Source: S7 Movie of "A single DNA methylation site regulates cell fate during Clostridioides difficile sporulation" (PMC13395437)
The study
The authors examine how the early steps of spore formation are controlled in this anaerobic gut bacterium, including the activation of σF, the earliest-acting sporulation-specific sigma factor. A sporulating cell divides asymmetrically into a larger mother cell and a smaller forespore.

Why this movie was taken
It follows cells that had already switched on σF when they were moved to nutrient-rich conditions. Wild-type cells carry a σF activity reporter (the gpr promoter driving SNAP-tag). They were grown for 14 h on sporulation-inducing medium, labelled once with a fluorescent SNAP substrate before filming, then spotted on a nutrient-rich agarose pad in a sealed anaerobic chamber at 37 °C. Single panel: phase contrast in grey, with the fluorescence in red, which appears to be the SNAP label (the caption gives no colour key). Label may fill a whole cell or be confined to one compartment; unlabelled cells are also present. Imaged every 2.5 min for about 4 h; no clock or scale bar is visible.

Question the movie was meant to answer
What do cells with different patterns of σF reporter signal, and their unlabelled neighbours, do after transfer to rich medium?

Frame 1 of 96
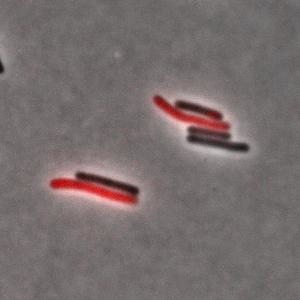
Sporulating *C. difficile* normally divides near one pole, giving a small forespore and a larger mother cell that engulfs it. σF is made before that division but held inactive by the anti-sigma factor SpoIIAB. In *Bacillus subtilis*, the phosphatase SpoIIE activates SpoIIAA, which frees σF, essentially only in the forespore after the polar septum forms; earlier work in *C. difficile* also found gpr-driven SNAP confined to the forespore (PMC3789829). Here, σF drives SNAP-tag from the gpr promoter, so label confined to one end would suggest forespore activity, whereas label along a whole rod suggests σF became active without a compartment to restrict it. Because the substrate was given once, the label marks SNAP made before transfer, and growth should dilute it. The experiment asks whether rich medium lets such cells return to growth or whether σF activity has already committed or harmed them.

At the start, one rod in each of the two groups is strongly labelled from pole to pole, with no visible septum or dark compartment, so σF was probably active throughout an undivided cell. One short rod carries label near one end only, more than twice what the adjacent bright cell's glow would put there, so forespore-restricted σF activity is the likelier reading. The remaining neighbours show no label beyond that glow. No cell contains a phase-bright spore, so none has visibly reached late sporulation.

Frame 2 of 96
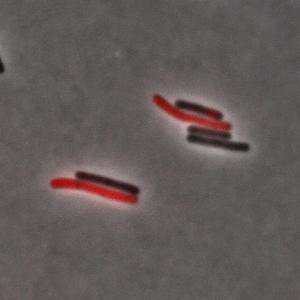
None of the cells has visibly elongated, divided or lysed in these 2.5 minutes. That is too short to separate arrested cells from ones still adjusting to rich medium: cells leaving a starved, sporulating state usually need time to rebuild ribosomes and wall synthesis before they lengthen. The two fully labelled rods keep their signal from pole to pole, so their envelopes still hold the SNAP protein. The slight overall dimming is shared with the background and does not indicate dilution or loss.

The short rod above the labelled cell in the larger group keeps its label in the same end third. The bright neighbour runs beside most of this rod, so stray light would not pick out one end. Forespore-restricted σF activity remains the better reading, although no septum is resolved.

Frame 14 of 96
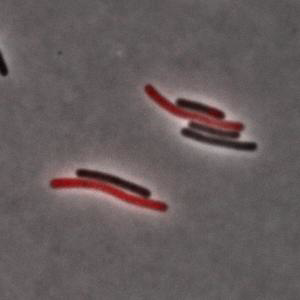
The fully labelled cells have left arrest and resumed growth: over 30 minutes in rich medium both lengthened by roughly 30%, slowly at first and then faster, as expected if they are rebuilding ribosomes and wall synthesis. Whole-cell σF activity therefore did not block at least the start of regrowth. Their label stays pole to pole but dims, consistent with old SNAP being diluted into new cytoplasm, though bleaching could contribute. The rods bow as they extend, probably because contact with neighbours and pad friction resist the lengthening wall.

The unlabelled rods grew by about 20%, so the σF-active cells are not lagging behind them. The short rod with label at one end has lengthened by only about 5%. Its label boundary has persisted, whereas free cytoplasmic SNAP should mix within seconds, which strengthens the case for a sealed polar septum. Asymmetric division, rather than σF activity alone, may be what holds that cell back. No cell has divided or lysed.

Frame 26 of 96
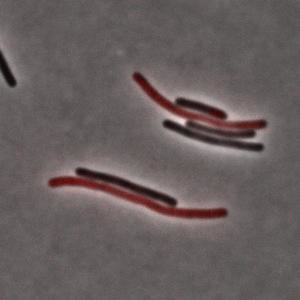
The σF-active rods are now in sustained growth. In these 30 minutes, the fully labelled cell in the smaller group lengthens by about half, gaining more per step as it gets longer, as expected when wall synthesis scales with cell size. The other fully labelled rod gains about 40%, close to the unlabelled rods (about 35–40%). Prior whole-cell σF activity therefore imposes no visible growth cost so far.

The labelled cell in the smaller group is now about twice its starting length, yet no rod shows a clear constriction or separation. Division probably lags while cells rebuild medial division machinery, though a persisting block is possible.

SNAP label fades evenly along the growing rods but much less in the polar compartment of the short rod, which has barely lengthened. That contrast favours dilution by growth over bleaching as the main cause. Its intact boundary and near-arrest after an hour fit a cell that septated and remains committed to sporulation, although damage could also stall it.

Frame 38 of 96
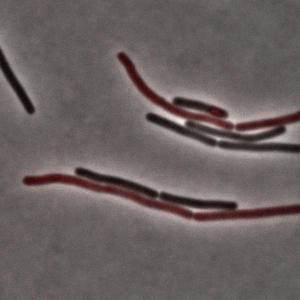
The regrowing cells now divide, so the division lag was temporary and earlier whole-cell σF activity did not prevent a return to vegetative proliferation. An unlabelled rod in the smaller group separates first. The fully labelled cell of the larger group follows, then one of its unlabelled neighbours and, last, the other fully labelled cell. Both daughters of each labelled cell inherit the dimming SNAP label, as expected when a cytoplasmic protein is shared at division and diluted by growth.

The unlabelled rods split near midcell, but the labelled ones split off-centre, roughly one-third and two-fifths along their length. These sites are too far from the poles to resemble sporulation septa; probably the long cells hold several chromosomes and used one of several possible sites. The shorter unlabelled rod of the larger group lengthens without dividing.

The short rod still barely grows. Its labelled compartment now stands out as a less phase-dark body behind a darker polar tip, consistent with forespore development, possibly engulfment, though no phase-bright spore is present.

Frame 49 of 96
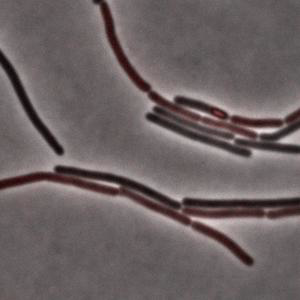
The descendants of the σF-active cells now divide in quick succession. Each fully labelled founder has at least five visible labelled descendants, and several are shorter than their still-undivided unlabelled neighbours. In both lineages, one daughter of the first split divides early in this interval, then one of its products divides again near the end. That is too soon for the newborn cell to have doubled in length, supporting my idea that these long cells held several chromosomes and used several sites. They are probably working off a division backlog. The unlabelled rod that had not yet divided now splits too, and the half that lies clear of labelled cells shows no SNAP above background. Growing sister cells slip past one another at their new poles.

The short rod has stopped lengthening, about a fifth longer than at the start, while its forespore matures. Its labelled compartment is now a sharply outlined, phase-lighter oval set inside the mother cell, with dark cytoplasm at both ends, making engulfment likely. Rich medium has therefore not reversed this cell's program, unlike that of the undivided σF-active cells.

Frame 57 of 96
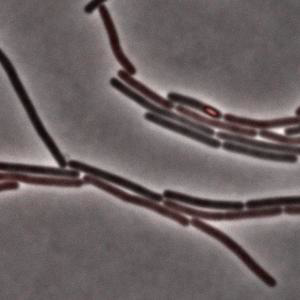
The unlabelled cells now catch up in division, while most short daughters of the σF-active cells lengthen before splitting again. In the smaller group, both unlabelled rods divide within minutes of each other, and the long unlabelled rod in the larger group splits near its middle. Only the longest labelled descendants visibly divide, one in each lineage. Labelled daughters that stay in view lengthen by about 45–50% in 20 minutes without dividing, against about 40% for the unlabelled rods. This fits a largely cleared division backlog and a return to coupled growth and division, with no visible inherited cost of earlier whole-cell σF activity. Their label keeps fading as cytoplasm is added.

The short rod still does not grow and is merely shifted by its elongating neighbours. Its forespore keeps concentrated label, and in phase contrast its centre brightens from about two-thirds of the medium's brightness to about equal to it. The label adds nothing measurable to that phase signal, so the forespore is turning phase-grey, a stage earlier work places at or after engulfment (PMC3789829), probably as the core begins to dehydrate.

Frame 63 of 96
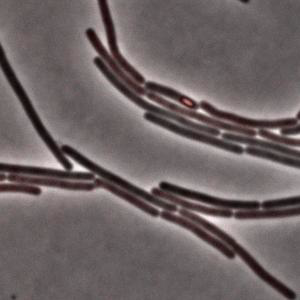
The descendants of the σF-active cells now behave like ordinary vegetative rods: they elongate, then split near midcell. In the smaller group, two long labelled rods each divide into roughly equal halves, the second slightly off-centre, and a new gap near the field's edge marks probably a third split. This contrasts with the uneven first divisions and supports restored midcell placement after the backlog. Labelled cells that remain undivided lengthen by about 30–40% in 15 minutes, and unlabelled ones by about 25–30%, so earlier σF activity still carries no visible growth cost. Their SNAP label is now faint. Pushed apart by elongation, sister cells slide past their new poles and come to lie side by side, starting to bundle the chains.

The sporulating cell stays the same length and is carried along by its growing neighbours. Its oval forespore retains concentrated label, and its centre is now about a quarter brighter than the medium in the phase signal, where the label does not contribute, while ordinary rods beside it stay dark. It is starting to turn phase-bright, so maturation is advancing as well as persisting.

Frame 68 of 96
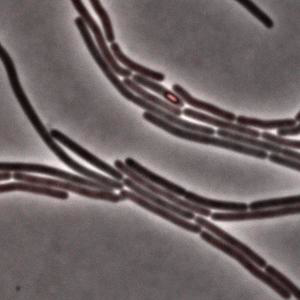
The σF-active lineages go through another round of near-midcell division, so restored vegetative division is holding. Four labelled cells split in these 12.5 minutes: one in the smaller group, then three in the larger group. Where both daughters can be measured, they are equal or nearly so. An unlabelled rod in the smaller group splits near its middle last, while the long unlabelled rod in the larger group still appears undivided. Trackable cells lengthen by about 20–30% whether labelled or not, so faint residual SNAP still carries no visible growth penalty.

Elongation is now reshaping the chains: a long unlabelled rod bows as its pole slides along its neighbour, as expected when a growing wall meets resistance.

The sporulating cell keeps its length while labelled neighbours slide alongside it. Its forespore holds concentrated SNAP, and its centre now exceeds the medium's phase brightness by about 40% inside a dark rim. Because SNAP label does not brighten the phase signal, this is real refractility, consistent with progressive core dehydration.

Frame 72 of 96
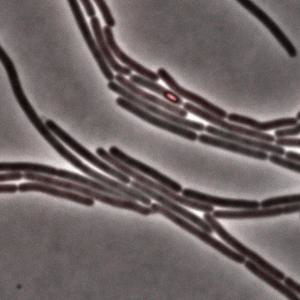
The unlabelled rods now catch up again, so the two classes still differ mainly in division timing. In the larger group, the long unlabelled rod that had remained whole splits near its middle, and a second unlabelled rod follows slightly off-centre. At least one labelled descendant there also divides. In the smaller group, the two unlabelled sisters are now clearly separated. Traceable cells gain about 20% in 10 minutes whether labelled or not, equivalent to doubling in roughly 40 minutes, so σF history still leaves no visible growth cost.

Continued growth is turning end-to-end chains into bundles: opposing poles ride over one another and neighbours overlap further, probably because sliding past a sister takes less force than pushing the whole chain across the pad.

The sporulating cell neither grows nor divides. Its forespore keeps its dark rim and concentrated SNAP while label elsewhere is nearly diluted away, and its core gains further phase brightness, to roughly one and a half times the medium. Maturation is therefore still progressing in rich medium.

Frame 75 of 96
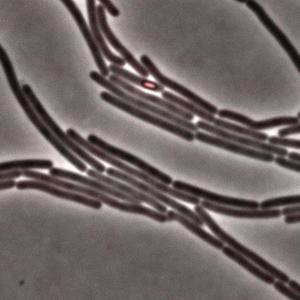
Growth and division continue side by side in both classes, so the σF-active lineages are keeping pace with their neighbours rather than recovering. In the smaller group, a faintly labelled rod splits into nearly equal halves, and a second probably splits near the field's edge. Two long, dark, apparently unlabelled rods also divide; each runs out of view, so their division sites cannot be judged. Measurable cells of both classes gain about 15–18% in 7.5 minutes, a doubling time of roughly 35 minutes and perhaps slightly faster than before.

New poles slide past each other within minutes of separation, widening the bundles. This suggests that daughters lose firm end-to-end attachment quickly, so wall extension pushes them sideways.

The sporulating cell keeps its length while growing neighbours carry and rotate it. Its forespore retains its dark rim and concentrated SNAP, and its core is slightly brighter again, nearly 1.7 times the medium in the phase signal. That supports continuing core dehydration as well as stable commitment.

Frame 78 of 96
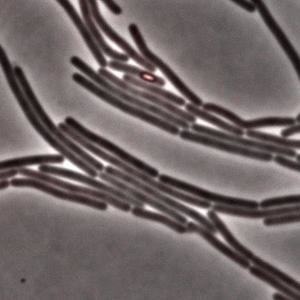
Both classes mostly elongate this time, and the growth is released mechanically as sliding. Traceable rods gain about 12–19% in 7.5 minutes, labelled or not, so doubling stays near 35–45 minutes with no visible σF-linked cost. The one clear division is in a faintly labelled rod at the outer edge of the smaller group's bundle. Its visible products look roughly two-thirds and one-third of the total, so midcell placement is not perfectly uniform, although overlap hides part of the mother's outline.

In the larger group, a labelled daughter's pole first barely advances against the tip of the sporulating cell, then slips beneath it within one 2.5-minute step and slides on alongside. That jump is too quick for local wall extension alone; neighbours' growth probably built up compression that was suddenly relieved.

The sporulating cell, though jostled, keeps its length and does not lyse. Its forespore's centre is now almost twice as bright as the medium in the phase signal, inside the dark rim. That continues the steady rise and supports progressive core dehydration, although the crowded surroundings also brighten the gaps between cells.

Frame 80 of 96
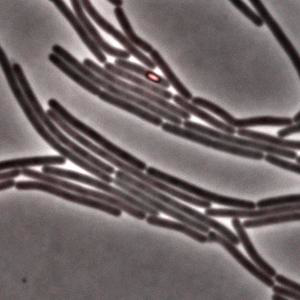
The σF-active lineages keep growing like ordinary vegetative cells: traceable rods gain about 6–11% in 5 minutes whether labelled or not, still a doubling time near 35–50 minutes. The clearest new division is in the smaller group, where a long rod at the bundle's outer edge separates; one product runs out of view, so its division site cannot be judged.

Elongation in the larger group pushes out two dark, unlabelled rods whose free poles swing together and align, probably helped by lateral crowding and the thin liquid film on the pad. A labelled daughter slides along the sporulating cell until their poles nearly line up. Another rod's advancing pole meets a neighbour end-on and the rod kinks, as expected when wall extension is blocked.

The sporulating cell keeps its length, but its forespore now has a broader, paler centre inside a sharper dark rim, at about twice the medium's phase brightness. That strengthens the case for ongoing core dehydration; a focus change could contribute a little, but the SNAP label cannot.

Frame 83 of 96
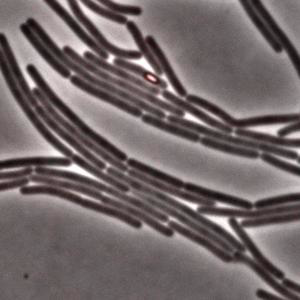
Both classes divide in this interval, so timing rather than growth capacity continues to separate individual families. In the larger group, the outer dark rod splits slightly off-centre, then the next rod along that edge splits into near-equal halves. In the smaller group, a dark rod also divides, at about 45% of its length. Among the σF-active descendants, the long rod that had kinked beside the sporulating cell divides at its kink, near the middle, and a second faintly labelled rod behind it also separates. Measurable rods gain roughly 13–20% in 7.5 minutes, labelled or not, so the doubling time is still about 30–40 minutes.

Growth also breaks the newly divided chain. The two daughters at the kink stay end to end for two steps, then abruptly slip past each other and lie overlapped. Probably compression from wall extension built up until the weak contact between new poles failed.

The sporulating cell keeps its length through this. Its forespore's centre is now almost white inside a crisp dark rim, at more than twice the medium's phase brightness, continuing the earlier trend. Progressive core dehydration is the better reading.

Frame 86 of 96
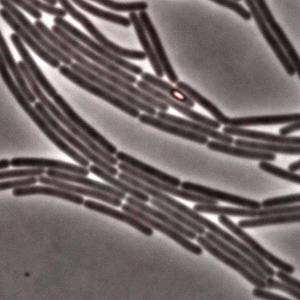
A division burst now runs through the σF-active descendants. In the smaller group, three adjacent, faintly labelled rods along the bundle's outer side separate within about 5 minutes, leaving gaps nearly side by side. The outermost two split into almost equal halves, so midcell placement still holds. Close relatives born at similar times probably reach division size together, which would explain why families divide in clusters. Measurable rods gain about 12–17% in 7.5 minutes, again without a visible σF-linked cost.

In the larger group, the sporulating cell first stays almost still, then is carried more than half its own length in two steps. A rod abuts its pole opposite the forespore, so growing neighbours probably drive it forward as resistance gives way; nothing suggests self-propulsion. It keeps its length and intact outline, and its forespore stays near the same pole. The core brightens a little further inside its crisp rim, to about 2.4 times the medium, consistent with maturation nearing completion but not proof of a finished spore.

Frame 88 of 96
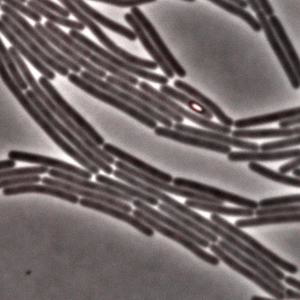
The forespore's phase brightness reaches a high level: its core stands out as a larger, nearly white oval at about 2.5 times the medium's brightness, inside a crisp dark rim. SNAP label now shows only around its margin because the bright core saturates the display, not because label has left it. The gain since the last frames is small, so core dehydration may be nearly complete in rich medium, though spore completion is untested. The mother cell keeps its length and is carried passively by growing neighbours.

Division spans both classes. In the smaller group, a dark rod splits slightly off-centre, and within one step its daughters' new poles slide past each other. In the larger group, a descendant of the σF-active founder, just ahead of the sporulating cell, separates at its kink; its label is now so dilute that it looks dark. Another dark rod divides near the field's edge, and a faintly labelled rod behind the sporulating cell probably splits near its middle. Measurable rods of both classes gain roughly 6–9% in 5 minutes, perhaps slightly slower than before, with no difference linked to σF history.

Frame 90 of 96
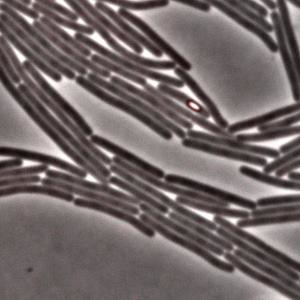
Growth is now buckling the chains in the larger group, because cells lengthening behind them have nowhere to go straight ahead. Two dark rods below the sporulating cell are driven outward by about a third of their length, though measurable rods gain only about 8–10% in 5 minutes. The push is therefore collective rather than their own growth. The chains they meet end-on rotate and sharpen into a V, and a faintly labelled rod held pole to pole at first then slips past its neighbour. The outer dark pair swings back against the bundle.

The σF-active descendants keep dividing: a faintly labelled rod in the larger group splits near its middle, and another separation appears in the smaller group, its site hard to judge. Labelled and unlabelled growth still match.

The sporulating cell keeps its length and barely moves, even as the dark rod beside it peels away. Its forespore core stays as phase-bright as before despite that new surrounding, making a neighbour's halo a less likely explanation and supporting a dehydrated core.

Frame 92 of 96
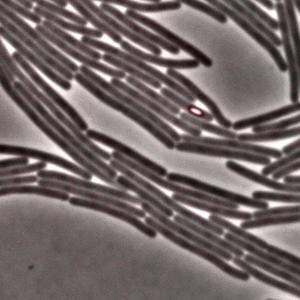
Growth is again outrunning the strength of end-on contacts, so chains in both groups fail and fold into overlap. In the larger group, the outer dark rod that had just swung inward moves farther past the pole of the rod ahead and angles into open space, probably pushed by growth behind it. In the smaller group, two dark rods that met tip to tip slide past each other. Measurable rods lengthen only about 8–11% in 5 minutes, with no visible σF-linked difference.

A faintly labelled rod beside the sporulating cell separates, though crowding hides its division site, so the σF-active lineages are still dividing. Another rod advances until its pole meets the sporulating cell end-on, yet that cell moves only slightly and keeps its length.

The forespore stays phase-bright with no further gain. The mother cell's edge beside it is hard to trace, but neither lysis nor spore release is evident.

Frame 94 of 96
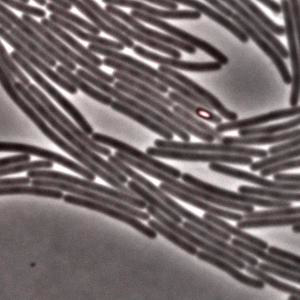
The opposing chains beside the sporulating cell stop resisting each other and interleave. The rods meeting there at the V had been tip to tip; now the dark rod ahead of the sporulating cell slides beneath its partner, and two rods below shift back along the bundle by about a quarter of their length. Measurable rods lengthen only about 7–12%, so accumulated compression from many growing cells probably drives the movement once the contacts fail.

Division continues too. In the smaller group, an outer rod splits slightly off-centre (about 45:55) and another separates farther along. In the larger group, new gaps appear in the faintly labelled bundle and along its lower edge. Residual SNAP is now too dilute to sort every cell by σF history, but no class has stopped growing.

The outer rod closes the bright space beside the forespore, yet the forespore stays phase-bright. This further weakens the halo explanation and supports a dehydrated core. The mother cell keeps its length, and its pole is traceable again, with no lysis or spore release.

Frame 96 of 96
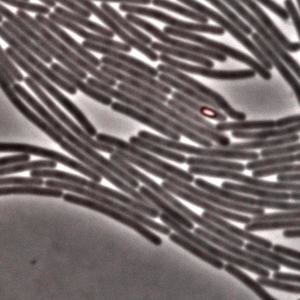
The buckled V gives way: the two dark rods that met tip to tip part within one step, and the upper one shoots past its partner into the opposing chains, again too fast for its own growth. The outer row of the smaller group shifts by about half a cell length as well. Dark patches appear where poles meet, including at the tip of a faintly labelled rod beside the sporulating cell, probably because crowded cells are starting to ride over one another.

Dark rods still divide: one below the sporulating cell splits into near-equal halves, and the rod ahead of it also separates. Traceable rods gain about 10%.

The sporulating cell keeps its length. Its forespore stays phase-bright and labelled; slightly less white, probably from focus, with no release.

Over four hours, then, two undivided cells with whole-cell σF activity resumed proliferation, while the one apparently compartmentalised cell stayed committed. Those numbers are small, but septation, rather than σF activity itself, looks like the better candidate for the commitment step.

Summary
In sporulating *C. difficile*, σF normally becomes active in the forespore after polar division. Here two rods carried SNAP label from pole to pole without a visible septum, so σF had probably acted in undivided cells. In rich medium both were lengthening by 32 min and had about doubled or nearly so by 62 min. They divided by 92 min, off-centre at first, and each had at least five visible labelled descendants by 120 min. By 155 min most divisions were near midcell, and growth matched that of unlabelled neighbours, doubling in roughly 30–45 min. Their label faded as cytoplasm was added.

One short rod had label confined to its end third. It lengthened by only about a fifth, stopped by about 105 min, and never divided. Its label became a sharply outlined oval inside the mother cell by 120 min, suggesting engulfment. In phase contrast, where the label does not contribute, the core matched the medium by about 140 min, was a quarter brighter by 155 min, and levelled off near 2.5 times the medium by about 217 min, probably through core dehydration. It remained unreleased at 237 min, while growing neighbours folded chains into crowded bundles and carried it along.

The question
The movie answers partly. Whole-cell σF activity did not prevent regrowth: both such cells elongated (frames 14–26), divided (frame 38) and founded proliferating lineages (frames 49–75), much like their unlabelled neighbours. The cell with compartmentalised label did not return to growth, and its forespore continued developing (frames 49–88). This fits commitment at or after septation rather than at σF activation. The second replicate (S8 Movie) agrees: its whole-cell-labelled rod divides, while three cells with polar label do not, and one of their forespores turns phase-bright. However, numbers are small, the septum was never resolved in this movie, the compartmentalised cell may simply have been further along, and spore completion was not tested. Dilution eventually made residual label unreliable for sorting descendants.

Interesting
First, the labelled rods' initial divisions were off-centre and came in quick succession (frames 38–49). They may have held extra chromosomes and several potential division sites. The pattern is fairly clear, its cause uncertain; imaging nucleoids and FtsZ or MinD during outgrowth would test this.

Second, the forespore kept its concentrated SNAP and brightened steadily although nutrients were plentiful (frames 44–88). The mother cell may continue its program autonomously, ignoring nutrients that its neighbours use. The rise in refractility is clear, but not every polar-labelled cell achieves it: in the second replicate, two such cells kept swollen, phase-dark forespores. Membrane dye, σE, σG and σK reporters, and transfer at defined stages would locate the point of no return; heat resistance and germination would test completion.

Third, end-to-end chains buckled and slipped faster than cells lengthened (frames 76–96), in one case between two daughters soon after their division (frames 81–83). Stored compression from growth probably broke weak pole contacts. I am moderately confident; varying pad stiffness, or comparing mutants in surface adhesins or type IV pili, would separate compression from adhesion or motility.

